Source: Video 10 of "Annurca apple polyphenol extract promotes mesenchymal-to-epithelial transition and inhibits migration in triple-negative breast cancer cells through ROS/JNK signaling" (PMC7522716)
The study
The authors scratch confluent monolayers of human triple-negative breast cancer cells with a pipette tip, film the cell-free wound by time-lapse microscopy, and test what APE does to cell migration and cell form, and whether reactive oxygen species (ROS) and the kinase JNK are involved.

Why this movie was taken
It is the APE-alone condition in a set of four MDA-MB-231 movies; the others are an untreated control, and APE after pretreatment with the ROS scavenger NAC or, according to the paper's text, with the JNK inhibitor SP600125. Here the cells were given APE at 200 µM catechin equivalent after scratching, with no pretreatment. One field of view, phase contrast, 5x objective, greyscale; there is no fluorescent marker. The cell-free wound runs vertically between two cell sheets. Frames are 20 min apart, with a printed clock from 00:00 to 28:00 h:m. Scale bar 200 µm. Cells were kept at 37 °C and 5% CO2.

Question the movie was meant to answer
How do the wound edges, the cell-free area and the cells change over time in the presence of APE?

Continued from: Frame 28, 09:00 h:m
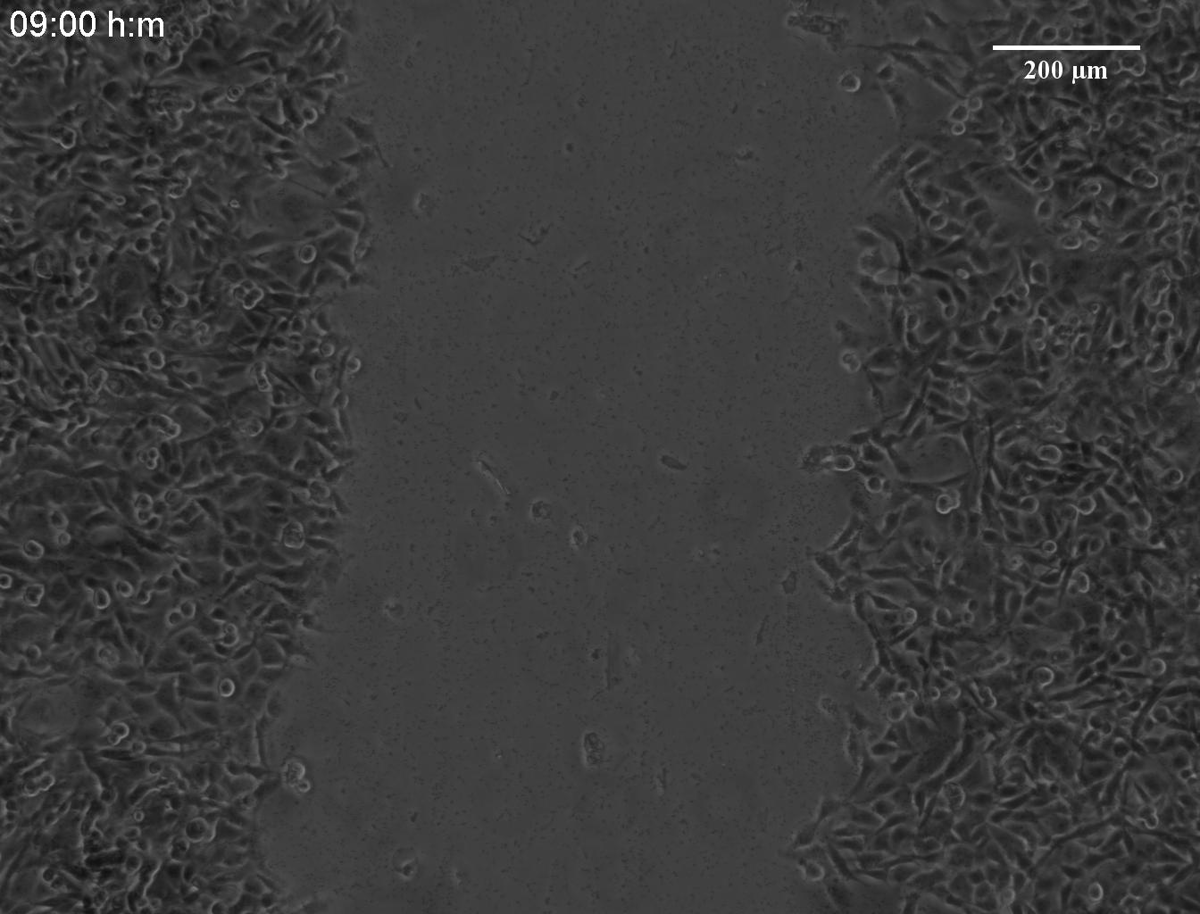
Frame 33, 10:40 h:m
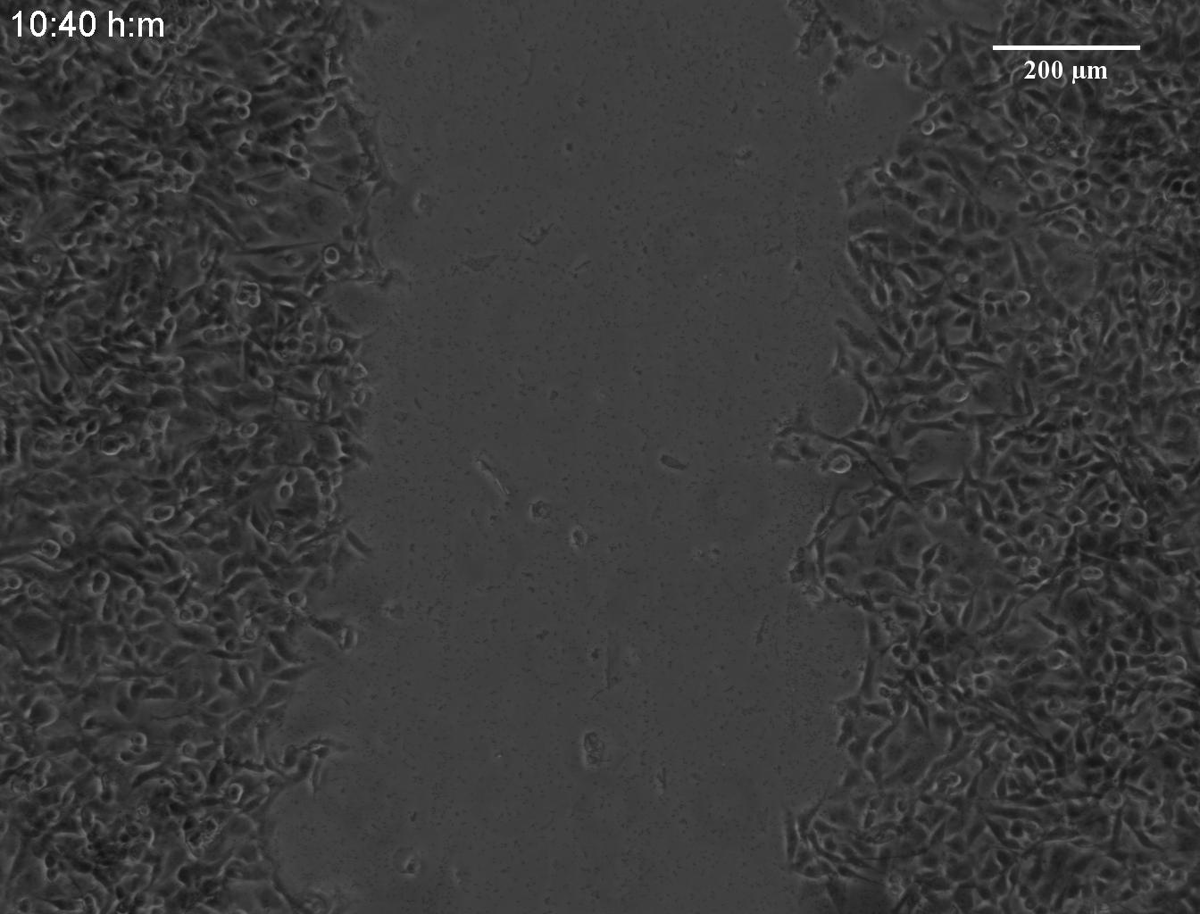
The cells under APE regain forward movement, and some of the rounding that held them back proves temporary. Low on the left margin, a cluster of rounded cells gives way by 10:00 to branched, spread cells reaching into the wound, so adhesion was probably restored there or mitosis ended. Left-edge cells gain up to about 50 µm in places. At the outpost midway along the right front, a ragged leading cell extends roughly 40 µm while its phase-bright neighbour stays round, narrowing the gap to about 550 µm.

Some cells clearly divide. The sphere high on the right front becomes a pair by 09:20, and its halves separate and flatten by 10:00. Behind the left front, a cell round at 10:00 is a pair by 10:40. Both fit mitosis of ordinary length, so APE has not blocked division outright.

Just below the right outpost, stretched cells form a concave arc between it and the next advancing group. They lie along the margin, probably under tension between better-anchored points; debris reached by the lower group may exaggerate its raggedness. Near the top right, cells bridging a loose group to the sheet withdraw, enlarging a cell-free recess. This fits weak cohesion and shows that local retreat accompanies net advance. Most deeper cells remain attached.

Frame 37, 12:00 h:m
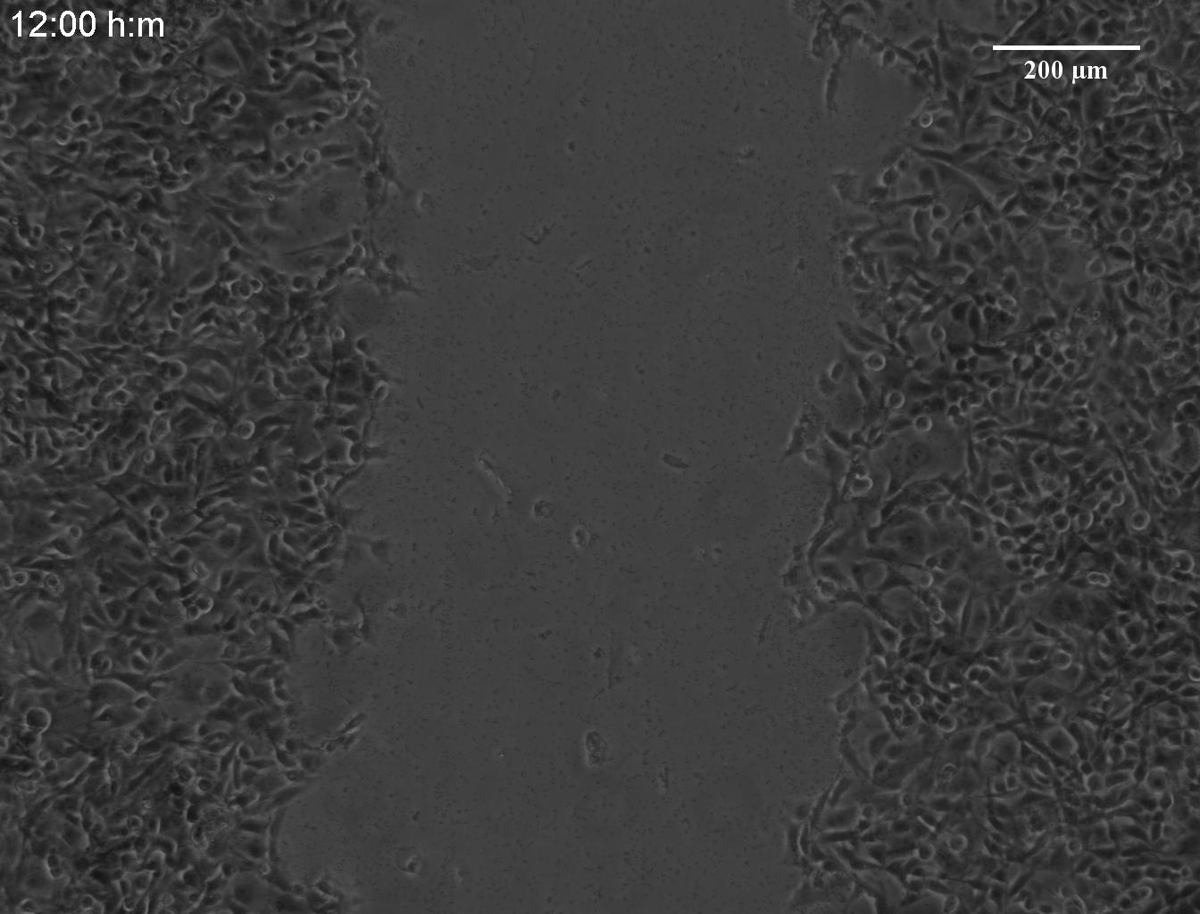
The left sheet keeps invading under APE while the right front largely holds or gives ground, so the gap barely narrows, to about 540 µm. Left-edge cells gain roughly 15–30 µm at several points, including the branched group lower down. On the right, the outpost cell draws back about 10–20 µm and becomes more compact, probably because its contraction outpaces its grip on the substrate. The arc below it persists.

Rounding has different outcomes. Just behind the upper left front, a sphere that had stayed round for about six hours, from near 05:00 to 11:00, becomes two-lobed at 11:20 and is no longer distinct by 11:40. Division would fit only after a greatly prolonged mitosis; in other work APE makes this line accumulate in G2/M (PMC6736874), but poor adhesion followed by respreading would look similar. The four-lobed cluster deeper in that sheet persists to 11:40 before rearranging into a row; several poorly spread cells or prolonged blebbing explain this better than ordinary division. Several new spheres appear above the right outpost, where mitosis or adhesion loss could be withdrawing cells from migration. Near the top right, an elongated cell now lies apart from the loose group, again fitting weak cohesion.

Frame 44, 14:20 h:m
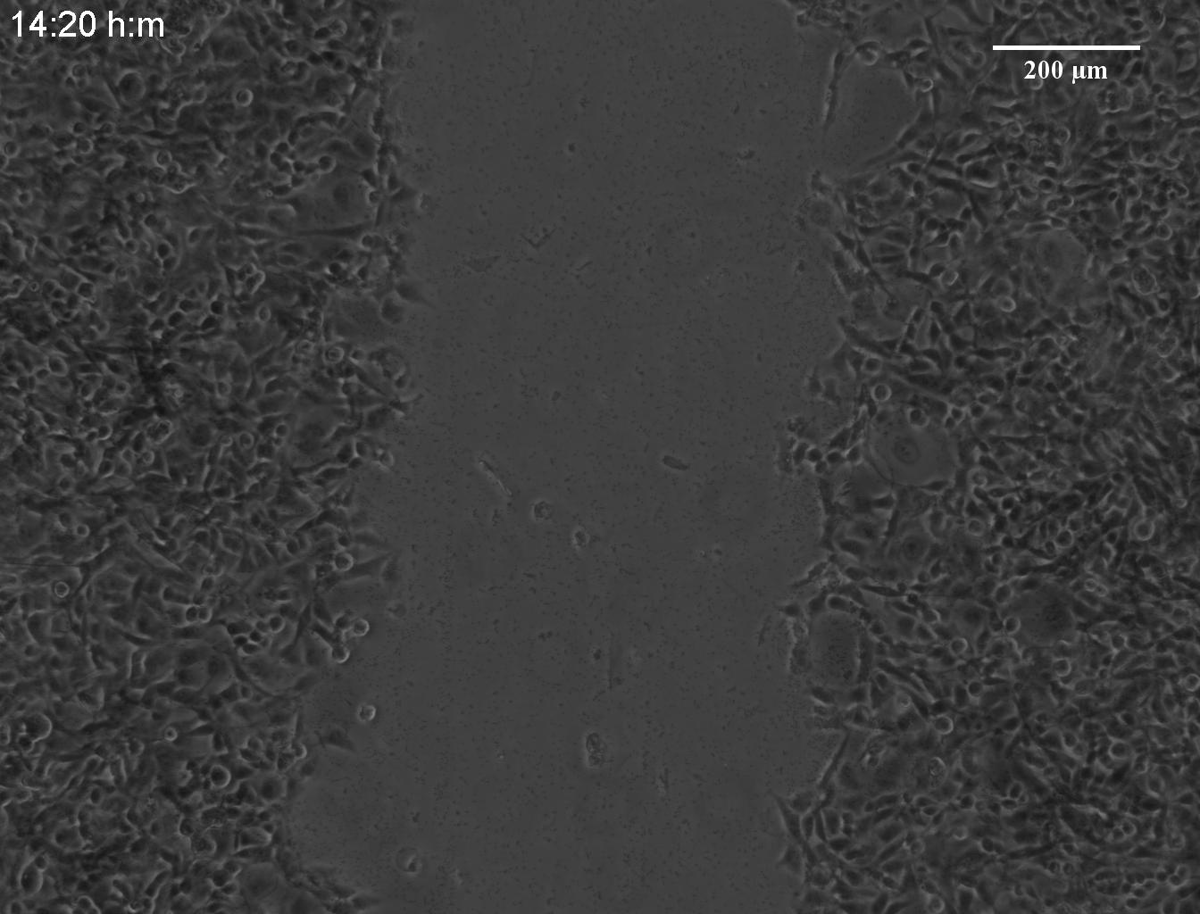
The cells keep closing the wound under APE, but slowly: the narrowest gap falls only to about 520 µm. The left front gains up to about 35 µm near its middle, and near its top thin, flat cells spread across a shallow bay by 14:00, carrying the margin further forward there. The upper right edge gains roughly 15–30 µm. Lower on the right, cells curve along the margin and nearly encircle an oval pocket by 13:20. The pocket is probably bare substrate, though a very flat cell cannot be excluded, so some movement goes sideways rather than inward.

Leading positions remain unstable. The tapered tip low on the left breaks up into rounded bodies by 12:40, and from 13:00 a lone sphere sits near its former end and stays through 14:20, suggesting rounding with detachment from neighbours, though mitosis is possible. The right outpost becomes a chain of small rounded cells or blebs, consistent with weak adhesion. Deeper in the right sheet, several spheres give way to spindles, so some rounding again looks reversible. Beside the outpost, an exceptionally flat cell shows a large nucleus, possibly a polyploid giant cell; the same cell can be followed back to 00:00, so APE did not produce it.

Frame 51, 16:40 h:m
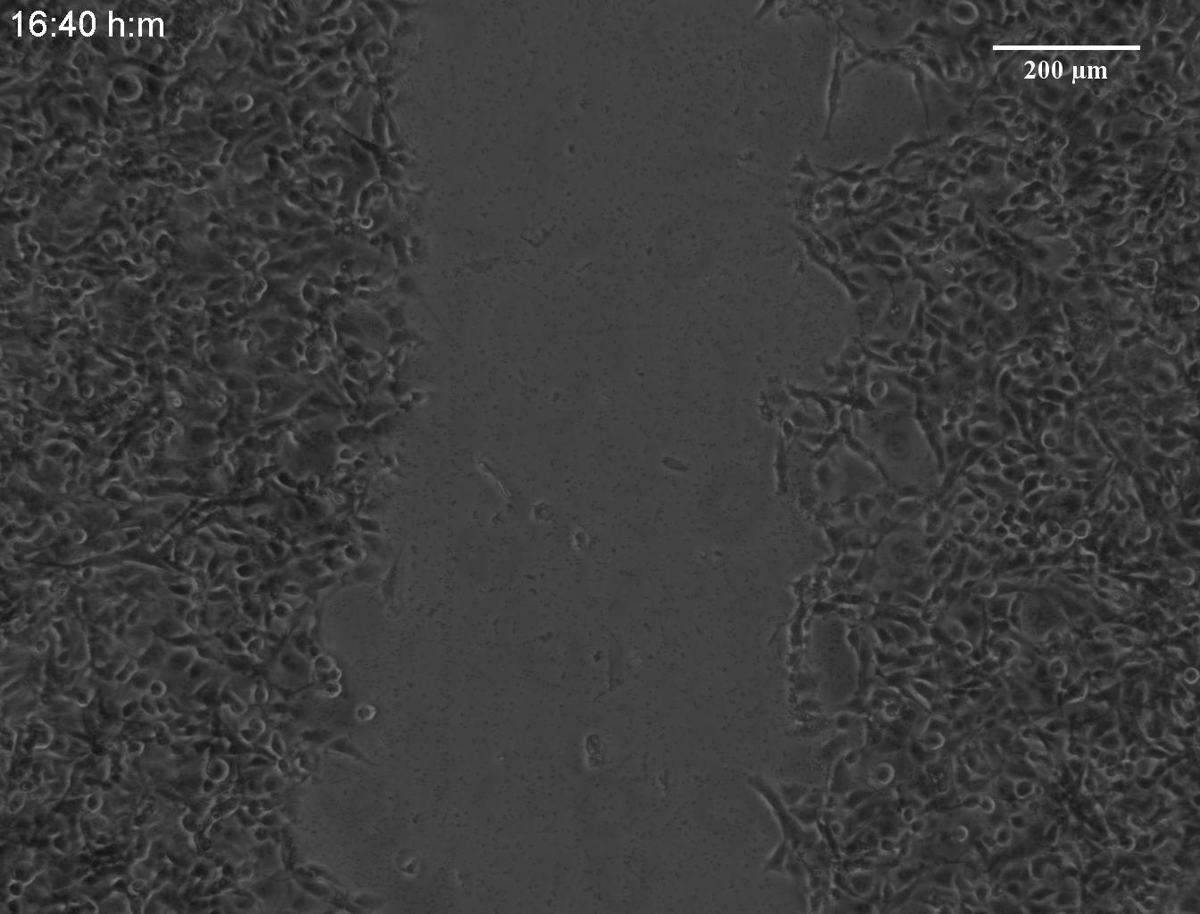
Under APE the cells push inward again, mainly through a few leading cells on the right front, and the narrowest gap falls to about 460 µm. The right outpost cells gain roughly 30 µm and go from a beaded chain to a branched group with a spindle cell lying along the margin, so they probably regained adhesion. Groups above and below gain similar distances. The margin between these points holds or retreats, deepening scallops that suggest tension between better-anchored cells.

The left front gains only about 15–25 µm at several points. Below its middle, rounded edge cells draw back about 35 µm and cluster while a triangular cell stays forward, opening a bay. Contraction, with poor adhesion, probably outweighs protrusion there.

The lone sphere lower on the left has not moved since 13:20, making normal mitosis unlikely and arrest, poor adhesion or death likelier. A tapered cell beside it extends about 25 µm, so the substrate still supports migration.

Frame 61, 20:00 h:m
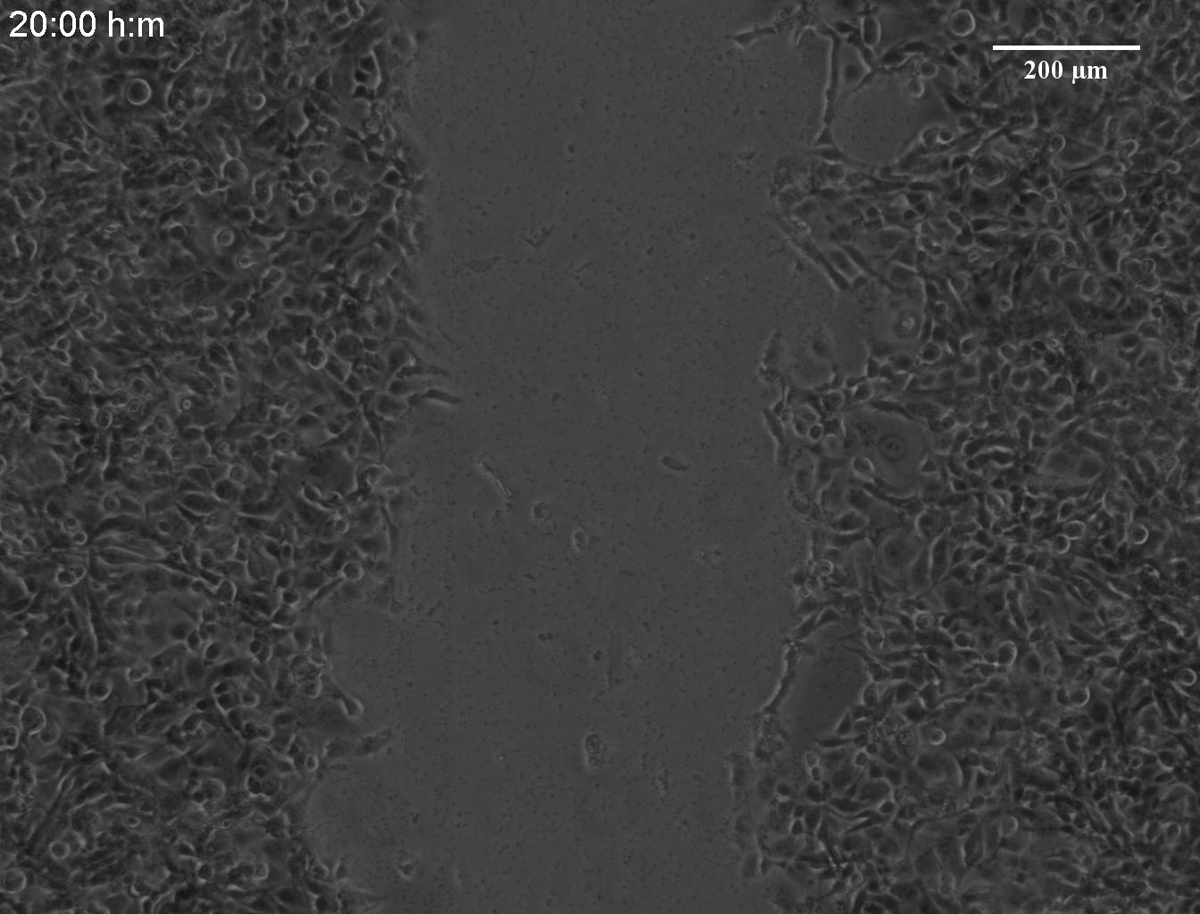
The cells still close the wound under APE, again through a few leaders, and the narrowest gap falls to about 410 µm. Midway along the left front, a pair of spindle cells pushes out roughly 45 µm, mostly by 18:20, then nearly stalls, while the opposite outpost holds its place. Protrusion probably outran the cells' ability to pull their bodies forward. Above that outpost, a very thin cell with a visible nucleus occupies the notch in the margin by 20:00, so some closure comes from flat spreading rather than from pointed leaders.

On the right, cells join up along the margin instead of only moving inward. Near the top, stretched cells link across the open side of the recess by about 19:00, enclosing it. Lower down, a thin chain of cells advances about 40 µm and draws the pocket out lengthwise. Contacts in this line are weak but can evidently bear some tension.

On the lower left, the lone sphere stays round and distinct throughout. It draws back about 15–20 µm toward the sheet, and from about 18:20 a thin dark strand joins it to the cells behind, leaving it as the rounded head of a stalk at 20:00. Seven hours of rounding rule out an ordinary mitosis, but the renewed link argues against simple death.

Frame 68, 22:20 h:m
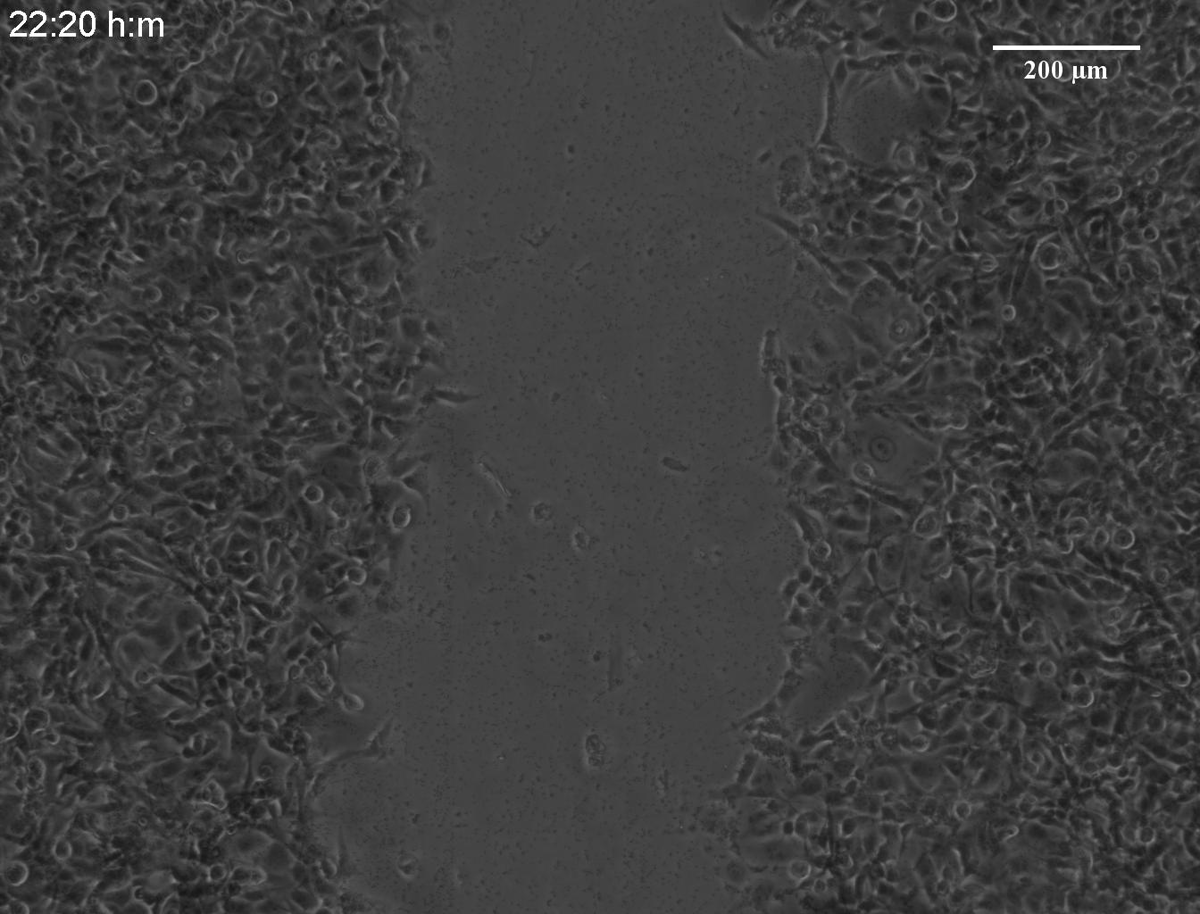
The cells still close the wound under APE, but slowly: the narrowest gap is now about 400 µm. The stalled spindle on the left front creeps on by roughly 25–30 µm with its rear following, so this protrusion was pulled up by the cell rather than lost. Just below, tapered tips gain a similar distance, but a neighbouring edge cell has rounded by 22:20. Lower still, the long-lived round cell remains a teardrop on its stalk. The right outpost holds its place, while a slender cell above it extends about 25 µm.

Lower on the right, the chain of cells beside the pocket shortens and its middle draws back while cells below move inward, so the pocket shrinks. Tension in the chain and cells spreading into the space probably both contribute.

Deeper in that sheet, a round cell becomes two-lobed by 20:40 and a close pair by 21:20, suggesting that some cells still divide. A second sphere is still smooth at 21:00, turns wrinkled and irregular by 21:40 and does not visibly respread, which suggests blebbing or death, although abnormal division is possible.

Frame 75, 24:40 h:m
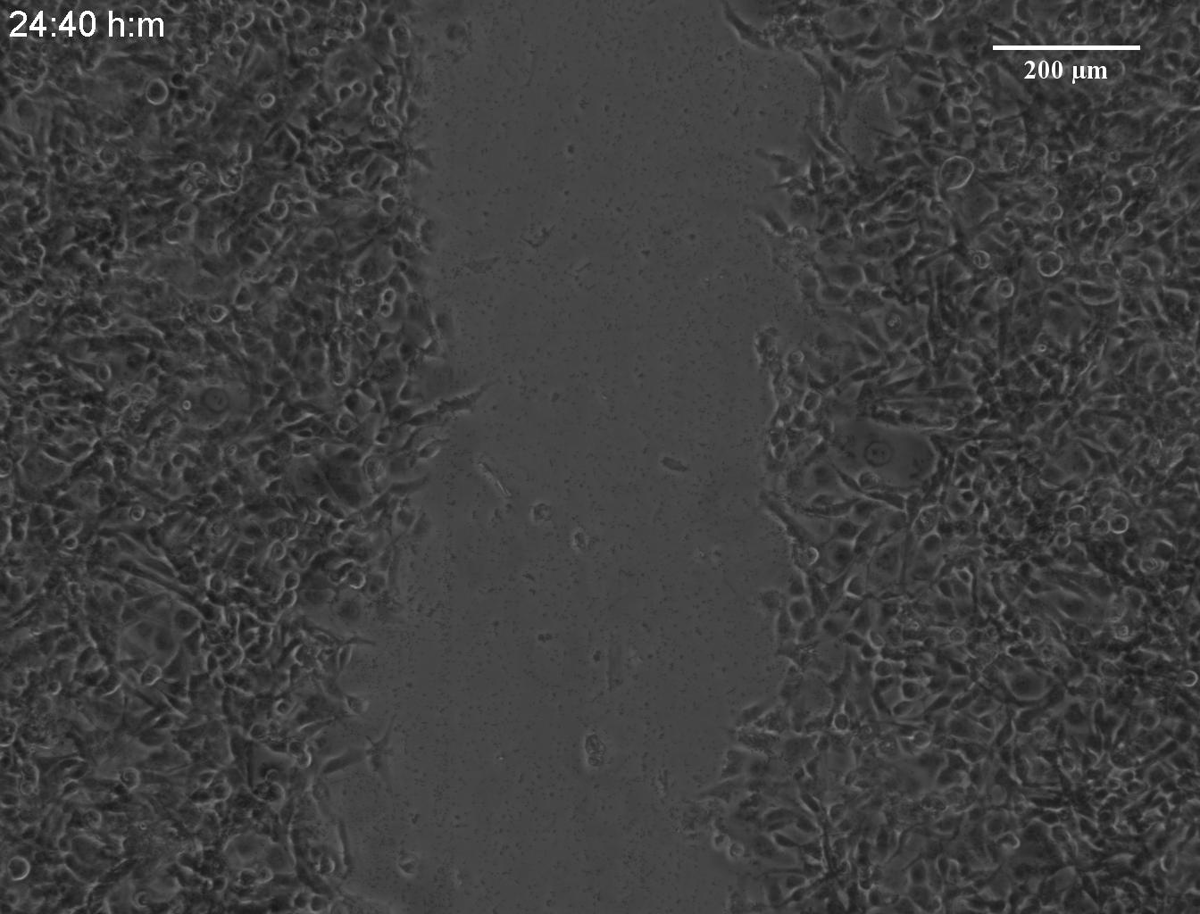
The cells under APE now mostly fill in and rearrange the fronts rather than extend their most advanced points: the narrowest gap falls only to about 390 µm. The left spindle's tip gains about 10 µm while the cell becomes ragged and branched, and the right outpost barely moves. Just below that outpost, edge cells gain roughly 25–35 µm. The recess near the top right and the lower pocket, both still open at 24:00, have largely filled with spread cells by 24:40. Cell entry and tension in the bordering strands probably both contribute.

The edge cell noted as rounded at 22:20 becomes a close pair by 22:40, and no rounded pair is distinct there by 24:40. That strongly suggests division followed by respreading, so cells at the front can still divide under APE.

Deeper in the left sheet, a very flat cell with a large nucleus becomes clearer, possibly another polyploid giant cell. Nearby, a persistent cluster of small round bodies suggests blebbing or fragments of a dying cell.

